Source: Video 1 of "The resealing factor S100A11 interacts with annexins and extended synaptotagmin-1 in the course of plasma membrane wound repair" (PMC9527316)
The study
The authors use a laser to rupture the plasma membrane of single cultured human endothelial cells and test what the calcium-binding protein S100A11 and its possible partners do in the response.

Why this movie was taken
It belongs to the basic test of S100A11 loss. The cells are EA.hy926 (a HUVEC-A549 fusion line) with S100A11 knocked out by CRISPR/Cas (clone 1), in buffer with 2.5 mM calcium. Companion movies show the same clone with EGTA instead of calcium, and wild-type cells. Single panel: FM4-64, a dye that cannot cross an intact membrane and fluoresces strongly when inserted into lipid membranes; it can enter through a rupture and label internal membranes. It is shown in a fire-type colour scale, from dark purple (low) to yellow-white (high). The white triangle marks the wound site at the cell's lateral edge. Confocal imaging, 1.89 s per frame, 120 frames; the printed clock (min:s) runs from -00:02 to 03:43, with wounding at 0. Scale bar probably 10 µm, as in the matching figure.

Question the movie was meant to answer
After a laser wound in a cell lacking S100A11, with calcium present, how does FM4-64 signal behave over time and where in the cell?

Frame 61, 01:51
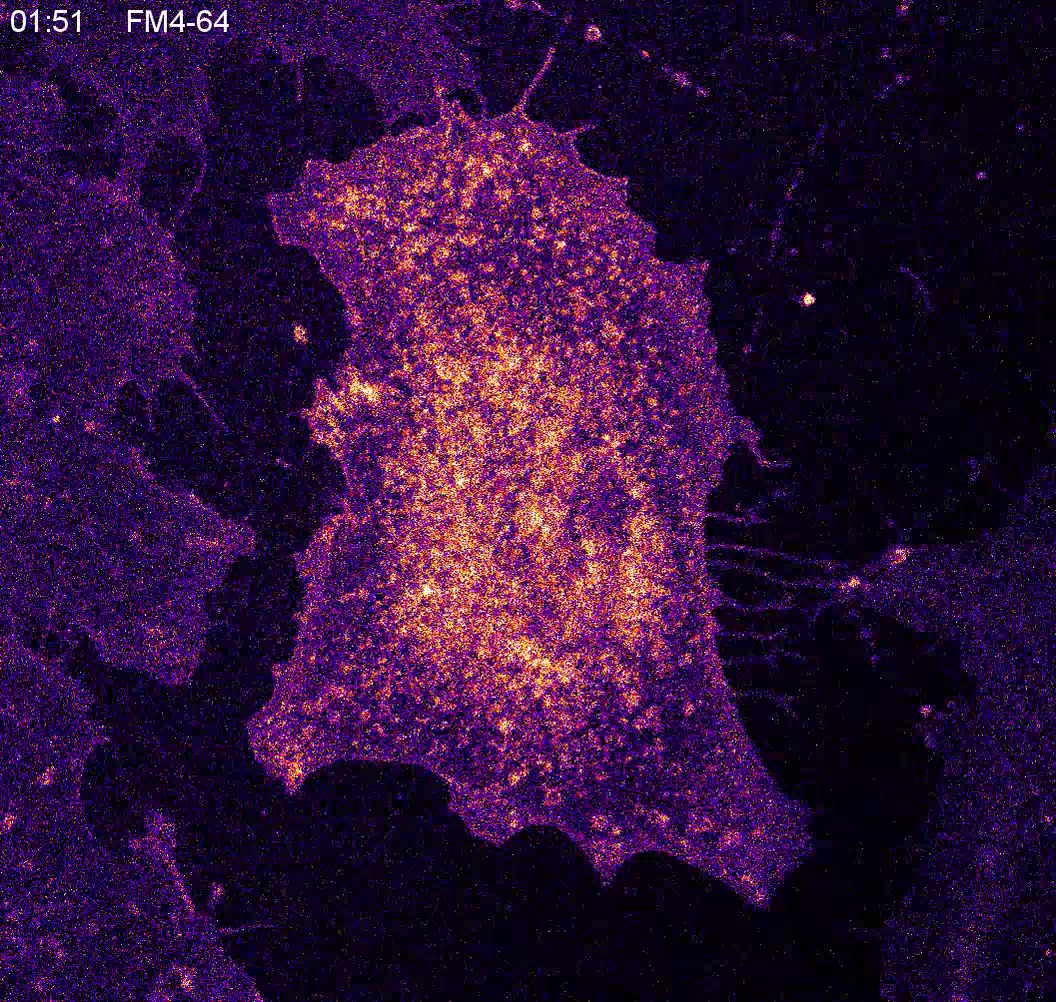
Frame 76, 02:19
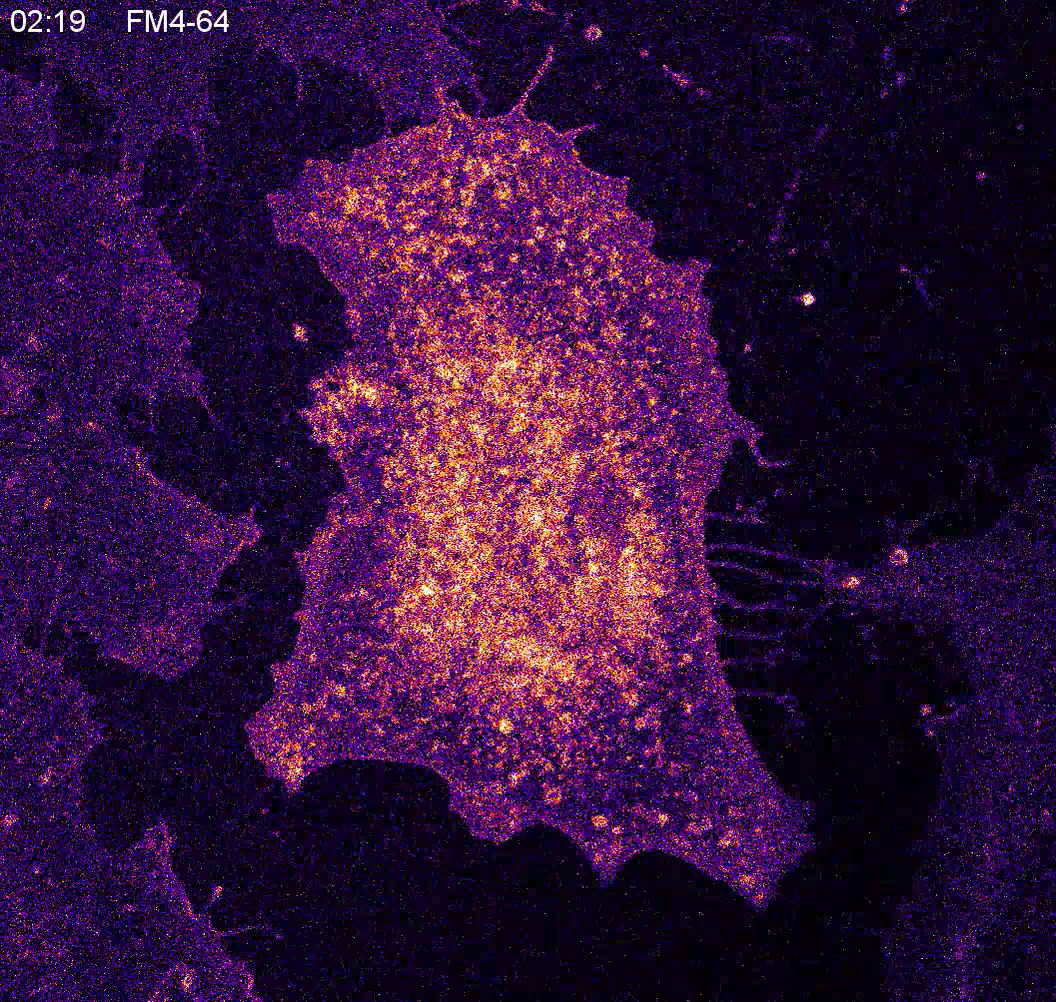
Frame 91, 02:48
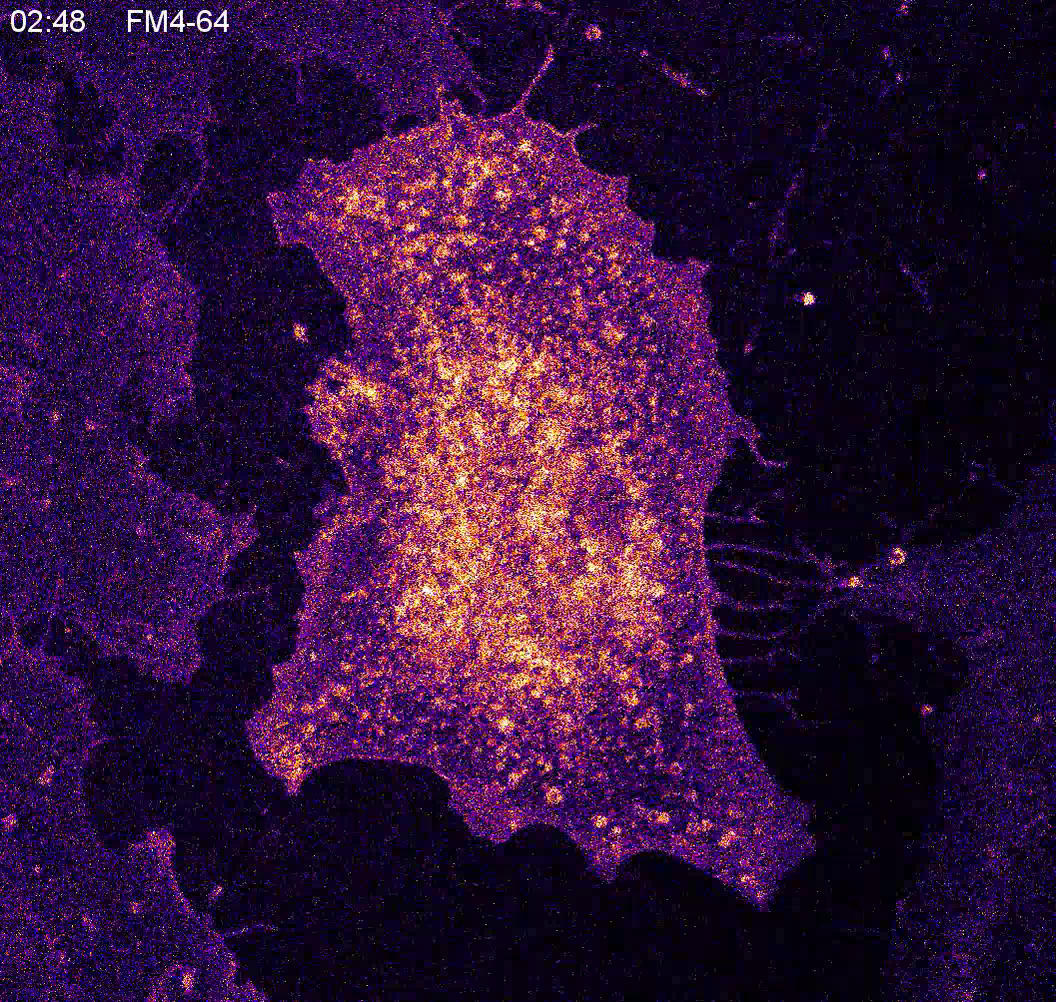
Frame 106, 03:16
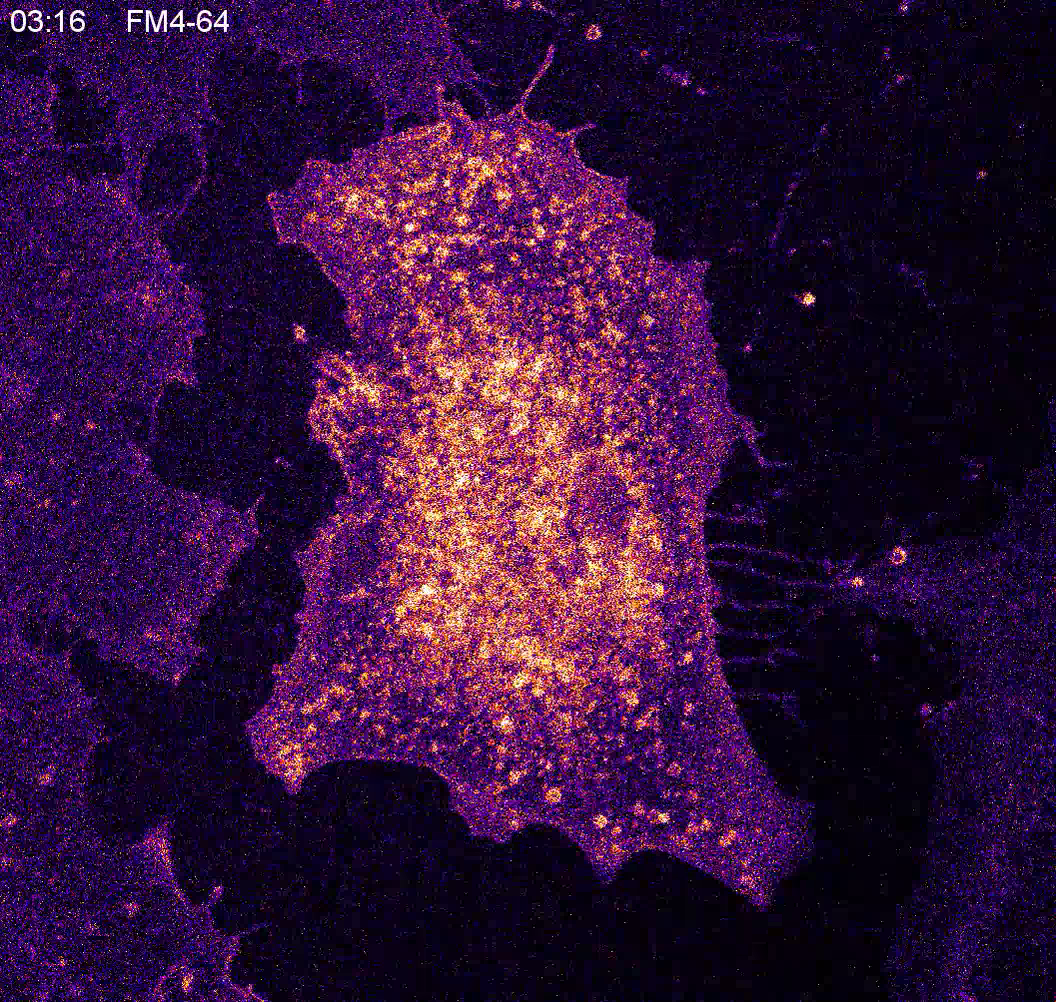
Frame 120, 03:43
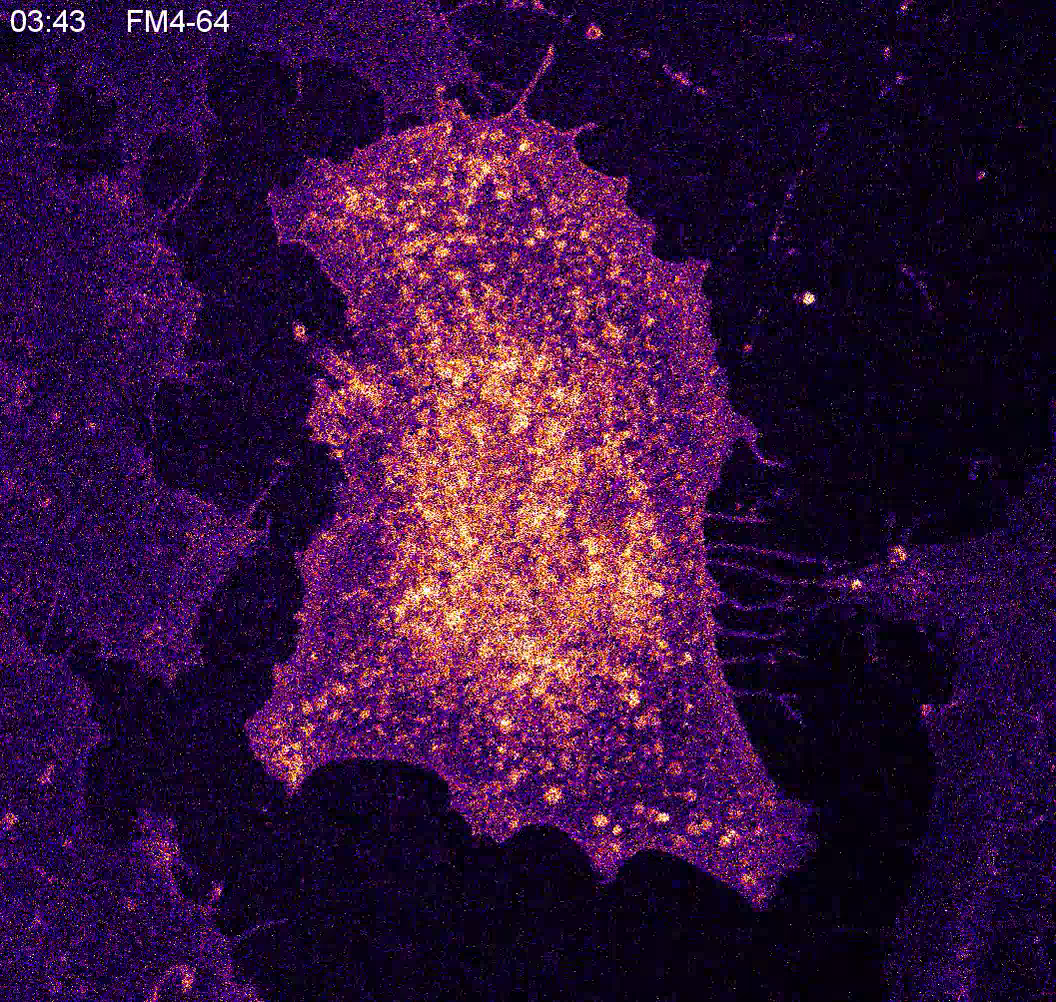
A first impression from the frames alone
A late flap with finger-like folds grows over the notch while dye gain slows. Frames: from about 01:50 a faint fan edges outward over the notch. It lengthens by about 2 µm by 03:16, acquires rib-like folds, leaves a dark pocket between itself and the lobe, and then largely stalls. By the earlier notes, central gain falls from about 6% to 2-3% per half minute during its growth. Established: actin-driven protrusion at wounds occurs in other cells. Inference: growth begins almost two minutes after injury, so it could be a delayed covering step, an ordinary leading edge restarting after cortical recovery, or slack membrane unfolding. The overlap with slowing leak is only a correlation, because dye saturation could slow the curve by itself.

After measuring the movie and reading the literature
A small ribbed flap sprouts beside a wound
In one leaky cell lacking S100A11, a small ribbed sheet pushed out from the rim of a laser wound about a minute and a half after injury; it was not seen in five other movies, and nothing shows that it sealed the hole.

First, the limits: this is one cell in one movie, none of five other movies shows the same thing, and the deciding tests (actin imaging, depth, a second dye) cannot be run here.

What is seen. The laser bites a notch out of the left edge of a cell lacking S100A11 and leaves a small lobe beside it. For almost a minute and a half the notch hardly changes. Then a thin sheet emerges from its upper inner lip, lengthens outwards and develops parallel ribs, with a dark pocket between sheet and lobe. The first sustained advance is at frame 48 (01:27), earlier than the first reader's 01:50; the total is 3.4 um. It moves at 1.2-1.8 um per minute and then at half that, slowing without a clear stall. Drift is under one pixel.

"Over the notch" goes too far: much of the sheet lies outside the pre-wound outline and the pocket is only partly bridged.

Is it special to the wound? Sampling cell outlines, three flap points advanced 2.2-3.4 um. Elsewhere the median was zero and the largest value 2.6 um, and the largest advances all belonged to unwounded neighbours. So protrusions of similar reach are ordinary in this field, but on the wounded cell only the wound lip did it. That counts against a general restart of its edges, and leaves passive unfolding of torn membrane open.

Did it slow the leak? Not shown. Central gain per half minute had fallen from 75% to 22% to 12% beforehand. A two-phase curve fitted to frames 4-50 alone predicts 125.6 at the end; 126.3 was seen. The dye slope does dip at flap onset, but recovers, and the cell's far bottom dips too. Nearly a tenth of central pixels are clipped at the end. The paper's mean curves for both null clones bend in the same way.

Other movies. The null cell in EGTA keeps an open hole; the wild-type cell has a bright plug and a thin process nearby. Two unrescued null cells show no sheet, in smaller panels; E-Syt-depleted HUVEC make looped structures much earlier.

The source does not mention the flap; Figure 1A is too small and jumps from 60 to 181 s, and Figure S2 shows only the EGTA companions. Actin build-up and protrusions at single-cell wounds are known. The nearest opened study, in HeLa, has the delayed actin response without the outward sheet.

Verdict: lamellipodium-type protrusion at the wound lip 55%, passive unfolding 25%, dedicated covering step 10%. Cause and function are inference.

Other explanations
A. Passive unfolding or flattening of torn or curled membrane at the rim, or a rim moving into the focal plane, ~25%. For: single plane; bright membrane mass at the root; the lobe dims after frame ~60; growth only where membrane was torn. Against: near-constant advance for over a minute with straight ribs, beyond the old outline, no field drift.
B. Specific delayed covering step that reduces the leak, ~10%. For: confined to the wound lip on this cell, largest edge gain in the field, pocket partly bridged, brief dip in dye slope at onset. Against: most slowing came earlier; pre-flap kinetics predict the end level; pocket persists; 0 of 5 other movies.
C. Shedding scaffold or macropinocytic ruffle, ~5%. For: actin-rich protrusions after injury are described. Against: reported at 8-15 min; no vesicle release or cup closure seen here.
D. Artefact of drift, dye spread or display, ~2%. Against: checks.
Unassigned ~3%.

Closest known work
Nearest opened: PMC6636100, laser-wounded HeLa cells, F-actin at the wound rises from ~30 s and is above baseline by ~6 min. Same: delayed local actin response. Differs: basal wound, actin probe, no outward ribbed sheet.
PMC8509258 (opened by passage), review: actin-rich ruffles forming macropinosomes 8-10 min after injury in breast cancer cells; filopodia-like shedding scaffolds 10-15 min after injury in HeLa. Same: protrusions at a wound. Differs: later, actin shown, other cells.
PMC10161044 (opened by passage), states that F-actin repolymerises around the wound after resealing in HUVEC, citing Ashraf and Gerke 2021, not opened. Same: endothelial laser wounds. Differs: no flap in passages read.
PMC3914813 (abstract only): spontaneous transient lamellipodia, no wound.
Left as new: only the earlier time (~90 s) and the setting (a cell lacking S100A11 that kept taking up dye), in one cell.

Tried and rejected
Drift and display brightening as cause. A fixed threshold without contiguity gave false jumps, replaced by first crossing. Dye breakpoint at flap onset: none preferred; best added breakpoints at frames 100-105 with small gain. Regional dye slopes and sharpness: irregular wobble in distant regions too. Single-normal fronts at hand-picked edges were partly unusable (several thresholds failed, and the flap point jumped across the pocket); replaced by sampling the whole outline, though that mask merged the cell with neighbours, so points were assigned by position. Same flap in Videos 2, 3, 7, 9, 13: not found; Video 2 keeps a dark hole at the wound, Video 3 grows a thin process near the wound plug. Colour-scale inversion is approximate (residual ~21 levels), so grey levels are rough.

